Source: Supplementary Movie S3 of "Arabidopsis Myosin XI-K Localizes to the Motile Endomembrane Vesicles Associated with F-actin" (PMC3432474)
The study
The authors make fluorescently tagged myosin XI-K and markers for cell compartments, image them in living Arabidopsis leaf and root cells by confocal microscopy, and use myosin mutants and cell fractionation to ask what this motor carries.

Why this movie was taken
It is the mutant half of a pair; the partner movie shows the same marker in control Columbia-0 plants. The plant here is the triple knockout xi-k xi-1 xi-2 (3KO), lacking three myosins XI. It stably expresses SCAMP2-YFP, a marker of secretory (post-Golgi) vesicle clusters, which should be the green signal. The tissue is the leaf midvein epidermis, whose cells are elongated. Single panel, one channel, 25 frames of 512 by 291 pixels. No clock or scale bar is visible in the frames checked, and the frame interval and scale are not stated.

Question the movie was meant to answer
How do SCAMP2-labelled structures behave over time in leaf epidermal cells lacking these three myosins?

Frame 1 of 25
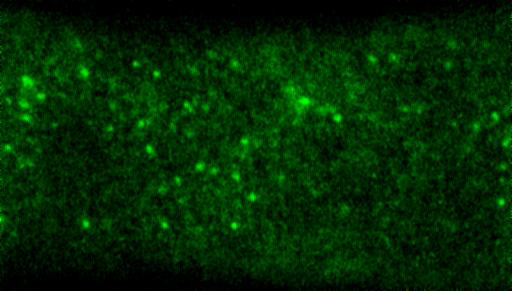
This elongated midvein epidermal cell keeps its secretory traffic in a thin layer of cytoplasm, probably pressed between the plasma membrane and a large vacuole. SCAMP2 is a membrane-spanning protein; in other plant cells it marks the trans-Golgi network, the secretory vesicle clusters that bud from it, and the plasma membrane those clusters deliver to. In normal Arabidopsis epidermis, myosins XI walk along actin bundles and drive fast movement of Golgi, vesicles and the streaming cytoplasm, either by carrying cargo directly or by dragging the surrounding fluid. This plant lacks XI-K, XI-1 and XI-2, so the movie tests how much SCAMP2 compartment movement survives on the remaining myosins, actin turnover and diffusion.

The mutant cell still makes SCAMP2 compartments and spreads them widely: several dozen discrete puncta lie scattered through the cortex, so these three motors are not needed to form them. The fainter haze between them probably combines SCAMP2 in the plasma membrane, seen face-on, with out-of-focus and unresolved small vesicles. Near the middle, one bright punctum sits in an irregular, branching patch that extends toward a second punctum, possibly clustered compartments or a thicker pocket of cytoplasm. The puncta form no obvious files along tracks, but a single frame cannot tell whether they are moving.

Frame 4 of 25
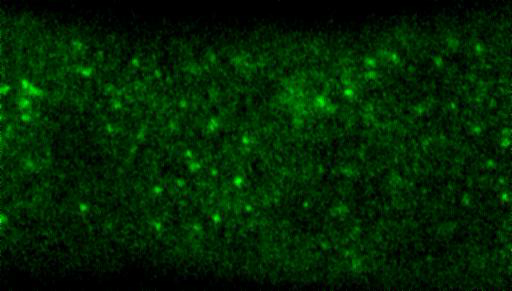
The SCAMP2 compartments remain mobile without XI-K, XI-1 and XI-2, but many shift only slightly and in different directions, so no shared flow like streaming carries them here. About half of the brightest puncta still have a punctum within roughly one punctum width of their first position at frame 4, far more than chance would give; the rest have moved, dimmed or left focus. Two of the puncta near the cell's middle hold nearly the same place throughout, as does the small group at the left end, suggesting they are tethered or held in crowded cytoplasm. A few others move more: the lowest bright punctum of the central group wanders back and forth, then makes a larger jump, provided it is the same compartment. Diffusion, actin rearrangement or the remaining myosins could explain such uneven motion, and the unknown frame interval rules out a speed.

The bright punctum in the branching patch steps away from it while the haze stays and loses its brightest spots. That fits separate compartments passing through or leaving a local pocket, rather than one branched structure. Right of the patch a faint oblique line of signal shows in frame 2, possibly a thin cytoplasmic strand or a compartment smeared by fast movement.

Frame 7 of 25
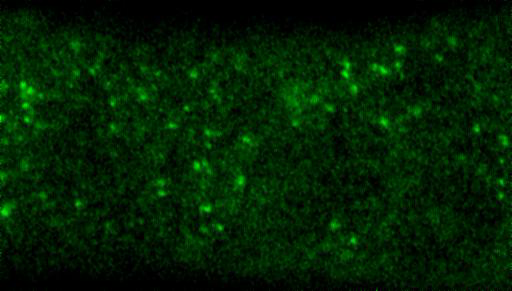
SCAMP2 compartments in this mutant cell continue to split into two behaviours: many jiggle around a fixed place, while others travel or cannot be followed. The left-end cluster and the two steady puncta near the cell's middle still hold their positions, which strengthens the case for tethering or confinement.

Just right of the hazy patch, a bright punctum appears to move away from it in uneven steps, all toward the right and the lower cell edge, with the longest step last. In frame 6 a faint oblique line of signal runs on from it in the same direction, close to where a line showed in frame 2, so it may be following a thin strand of cytoplasm, perhaps over actin. If it is one compartment, that persistence hints at residual directed transport by other myosins, though a short random walk could look the same. Its neighbours do not follow, so bulk streaming is unlikely. Several puncta and close pairs now brighten above it, and two appear near the lower edge where there was only haze, either arriving or entering focus.

The patch itself stays put, and its branches now resolve into separate puncta at its edge. That supports compartments lingering around a stationary pocket, probably of thicker cytoplasm.

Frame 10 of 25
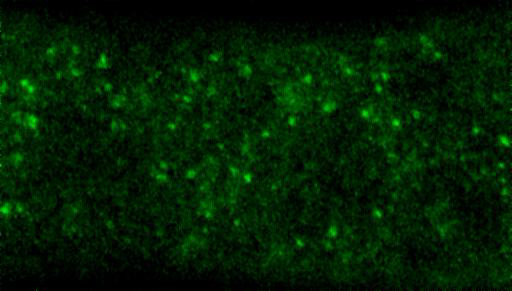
The cell still moves some SCAMP2 compartments individually, in short bouts between pauses, while many stay nearly in place. The punctum that seemed to head away from the patch now stalls, drifts slightly back, then appears to step right again. That weakens my earlier hint of persistent directed transport and fits stop-and-go or random motion better. Another punctum from above moves down toward it; the two nearly touch, then separate without visibly fusing, though they could have swapped identities. Both shift roughly along the same faint oblique line, which shows again in frame 8, so their back-and-forth motion may be guided by a shared strand.

Near the lower edge, one punctum barely moves while, on either side of it, two others appear to move apart in opposite directions. Streaming should carry close neighbours together, so local forces, perhaps from remaining myosins or shifting actin, are more likely.

The puncta beside and just below the patch hold their places, as do the upper left-end pair and the two near the cell's middle, apart from small shifts. Similar neighbours with such different mobility suggest uneven attachment or crowding in the cortex.

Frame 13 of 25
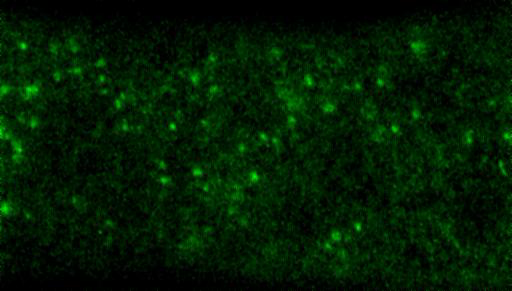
The cell lets individual SCAMP2 compartments wander and turn back while close neighbours stay put, so motion without these three myosins remains local and uncoordinated. Near the lower edge, what looks like one punctum travels deeper toward that edge, slows, then reverses toward its steady neighbour, which barely shifts. If it is one compartment, this reversal weakens my earlier reading of neighbours pulled persistently apart; shifting actin, brief engagement by remaining myosins, or random motion would all fit.

The left-end group is less fixed than I suggested. Its upper pair keeps its place but closes into one unresolved spot, while compartments below it rearrange into a short chain, which could be temporary crowding or clustering rather than fusion. Just below the patch and to its right, two puncta still hold position, supporting local confinement. A bright compartment farther right fades into haze, perhaps by leaving focus or dispersing; this view cannot distinguish those.

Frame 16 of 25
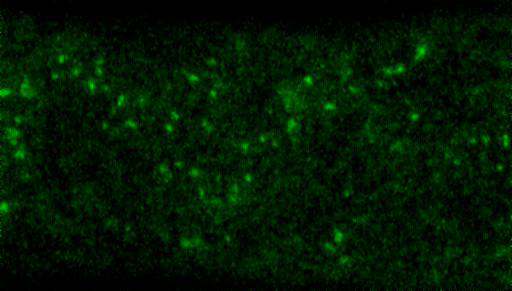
The mutant cell keeps most SCAMP2 compartments in place over these frames and may send a few on longer individual runs. About 70% of the brightest puncta still have one within about a punctum width of their frame-13 position. At the left end the upper pair comes apart; a very bright punctum then appears in the clear zone to its right for one frame, and another lies farther right in the next. If these are one compartment leaving the pair, it made two similar, nearly aligned steps under several puncta that barely move, as directed transport on actin would. But each position is seen only once along the way, and a nearer, dimmer punctum could have supplied the last spot, so this is only a candidate run. The pair's break-up still shows that such confinement is temporary.

Near the lower edge right of centre, a punctum moves inward over successive steps, dimming as its three neighbours stay put. Left of centre along the same edge, a hazy spot sharpens into a bright compartment, by gathering or by entering focus. Toward the upper right, two puncta come to lie in a short file leading to a brighter compartment, perhaps along a shared track, though chance alignment is possible. The patch and the puncta just below and right of it still hold, so nothing here reflects streaming of the whole cytoplasm.

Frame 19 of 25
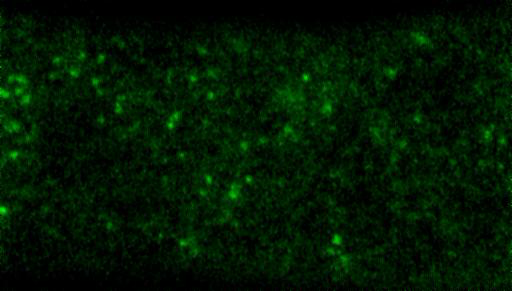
Near the upper right, the cell briefly lines up several SCAMP2 compartments along a path that may guide their movement. The short file becomes an oblique row of four, with one compartment apparently stepping up toward the brightest, then reduces to two spots: the rear one near its starting place and a blurrier one at the far end. This supports a shared track, probably actin, over chance alignment, but the inner compartments may have joined the far one, lost focus or moved on. Since the rear neighbour stays, the track, if real, does not carry everything along it.

The bright punctum where the possible left-end traveller would have stopped shifts a little and then holds its place, so the run, if it was one, does not continue. At the left end, the upper group opens into an arc of separate puncta, so its blending was crowding rather than lasting fusion. In the central group, faint neighbouring spots draw into one bright, elongated body, either crowding together or coming into focus.

Elsewhere confinement dominates: the lower-edge trio right of centre, a close pair left of centre and the puncta flanking the patch barely shift.

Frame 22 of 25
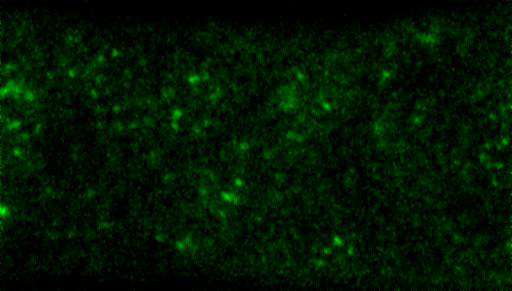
The cell reshuffles its SCAMP2 compartments within small neighbourhoods and sends none on a clear long run, so motion without these three myosins stays mostly short-range. Left of centre, the close pair I called nearly fixed is confined but not rigid: it stretches, opens into at least three spots, then returns to two in nearly the same place. That fits compartments loosely held or jostling together, although others moving through focus could look the same. Along the lower edge, one member of the trio appears to swing inward in small steps past a steady neighbour, then settles back slightly, and a fourth compartment appears on the side nearest the edge. So this cortical site gathers compartments, or they rise into focus, as others shift around it.

At the left end, the arc of puncta blurs together again, supporting reversible crowding. Near the upper right, both ends of the possible track keep their places, but the row does not re-form, so any traffic along it was brief. The hazy patch and its flanking puncta still hold. Two compartments beside the central group fade out while its brightest body stays and stands out more strongly from the haze, so leaving focus remains possible for them.

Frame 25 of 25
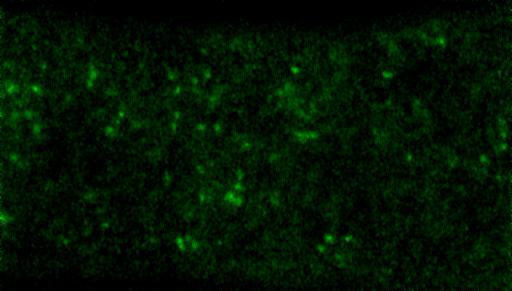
The cell ends the movie with SCAMP2 compartments still moving locally, but with more rearrangement than in the frames just before: fewer than half of the brightest puncta have one close to their frame-22 position. One of the puncta I called held, on the right flank of the hazy patch, now shifts down toward the compartments below it and is no longer separate. At the same time those compartments stretch into a short bar, so it may have joined them, though loss of focus could also explain its absence. The patch persists, and its haze now reaches down toward that bar; it dims only in step with the bleaching of the whole cell, so it is not dispersing.

In the central group, the upper punctum steps outward twice while its brighter neighbour stays. A spot then lies back near the starting place, either a return or a different compartment. The lower-edge group right of centre, now four or so compartments, rearranges without dispersing, and the other edge group left of centre splits into close spots.

Across the movie, local jostling, crowding and rare possible runs suggest that remaining myosins, actin movement or diffusion keep these compartments mobile without sustained streaming. How much the three missing motors normally add needs comparison with Columbia-0 plants.

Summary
SCAMP2 compartments, probably trans-Golgi network and secretory vesicle clusters, lie in the cortical cytoplasm of this elongated cell. In normal epidermis, myosins XI on actin drive much of the movement of such compartments, directly or through streaming (in tobacco leaves, exocytic vesicles move about as fast as a passive flow tracer; PMC4591342). This cell lacks three of those motors, yet it makes and scatters dozens of puncta (frame 1). About two thirds of the brightest puncta have one within roughly a punctum width in the next frame, but only about 40% after six frames, so confinement is common but not permanent. Others move in bouts between pauses, independently of their neighbours. Right of the patch, two puncta shift back and forth along a faint oblique line seen in frames 2, 6 and 8, and another near the lower edge reverses by frame 13. Around frame 16 one punctum may make a longer run from the left end, and in frame 17 several briefly line up near the upper right. Groups close up and reopen, as at the left end (frames 13–22), so their blending looks like crowding rather than lasting fusion. The hazy patch stays in place to frame 25. The whole cell bleaches by about half, so slow dimming is not loss of compartments. Remaining myosins, actin rearrangement and diffusion could all contribute. The frame interval is unknown, so no speeds can be given.

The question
The movie answers partly. Without XI-K, XI-1 and XI-2, SCAMP2 compartments remain discrete and mobile, but most movement is local, uncoordinated and often reversed. The puncta show almost no net drift, and several can be followed in place for ten frames or more. Frames 4–19 hold the best candidates for directed movement: shuttling along a faint line, a possible run and a brief file, but wide gaps between positions leave identities uncertain. No sustained streaming carries the visible puncta together. In the Columbia-0 partner movie, puncta change places more: about 30% of bright ones have a match within 4 pixels in the next frame, against about 50% here, and within 8 pixels after three frames about 31% against 55%. There, clustered puncta also stretch and move together beside a bright strand, and puncta on that strand cannot be followed from frame to frame. This fits reduced motility in the mutant, but how much slower it is cannot be stated, because frame interval and scale are unknown for both and the views differ in depth. One movie each cannot represent the genotypes.

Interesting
1. The hazy patch right of centre persists from frame 1 to frame 25 with undiminished contrast against the bleaching cell, while puncta at its flanks change. It may be a cytoplasmic pocket or a site that retains small vesicles. Persistence is fairly certain, its nature is not. Z-stacks with a cytosolic marker and an ER or actin marker would test this.

2. Compartments gather at new cortical sites. The lower edge right of centre has no bright group in frame 1, two puncta by frame 7 and a lasting group from frame 13. A second group forms along the lower edge left of centre by frame 15, and a bright body grows in the central group from frame 18. Peak signal at these sites rises roughly threefold against the background. Capture by actin or membrane contacts could explain this, as could a focus shift. Confidence is moderate. Fast volumetric tracking, with and without latrunculin B, would help.

3. Neighbours differ in mobility, and a few may make directed runs or shuttle along thin strands, perhaps on remaining myosins. Confidence is low to moderate. Faster two-colour imaging with an actin marker, and higher-order myosin mutants, could separate motor transport from diffusion.

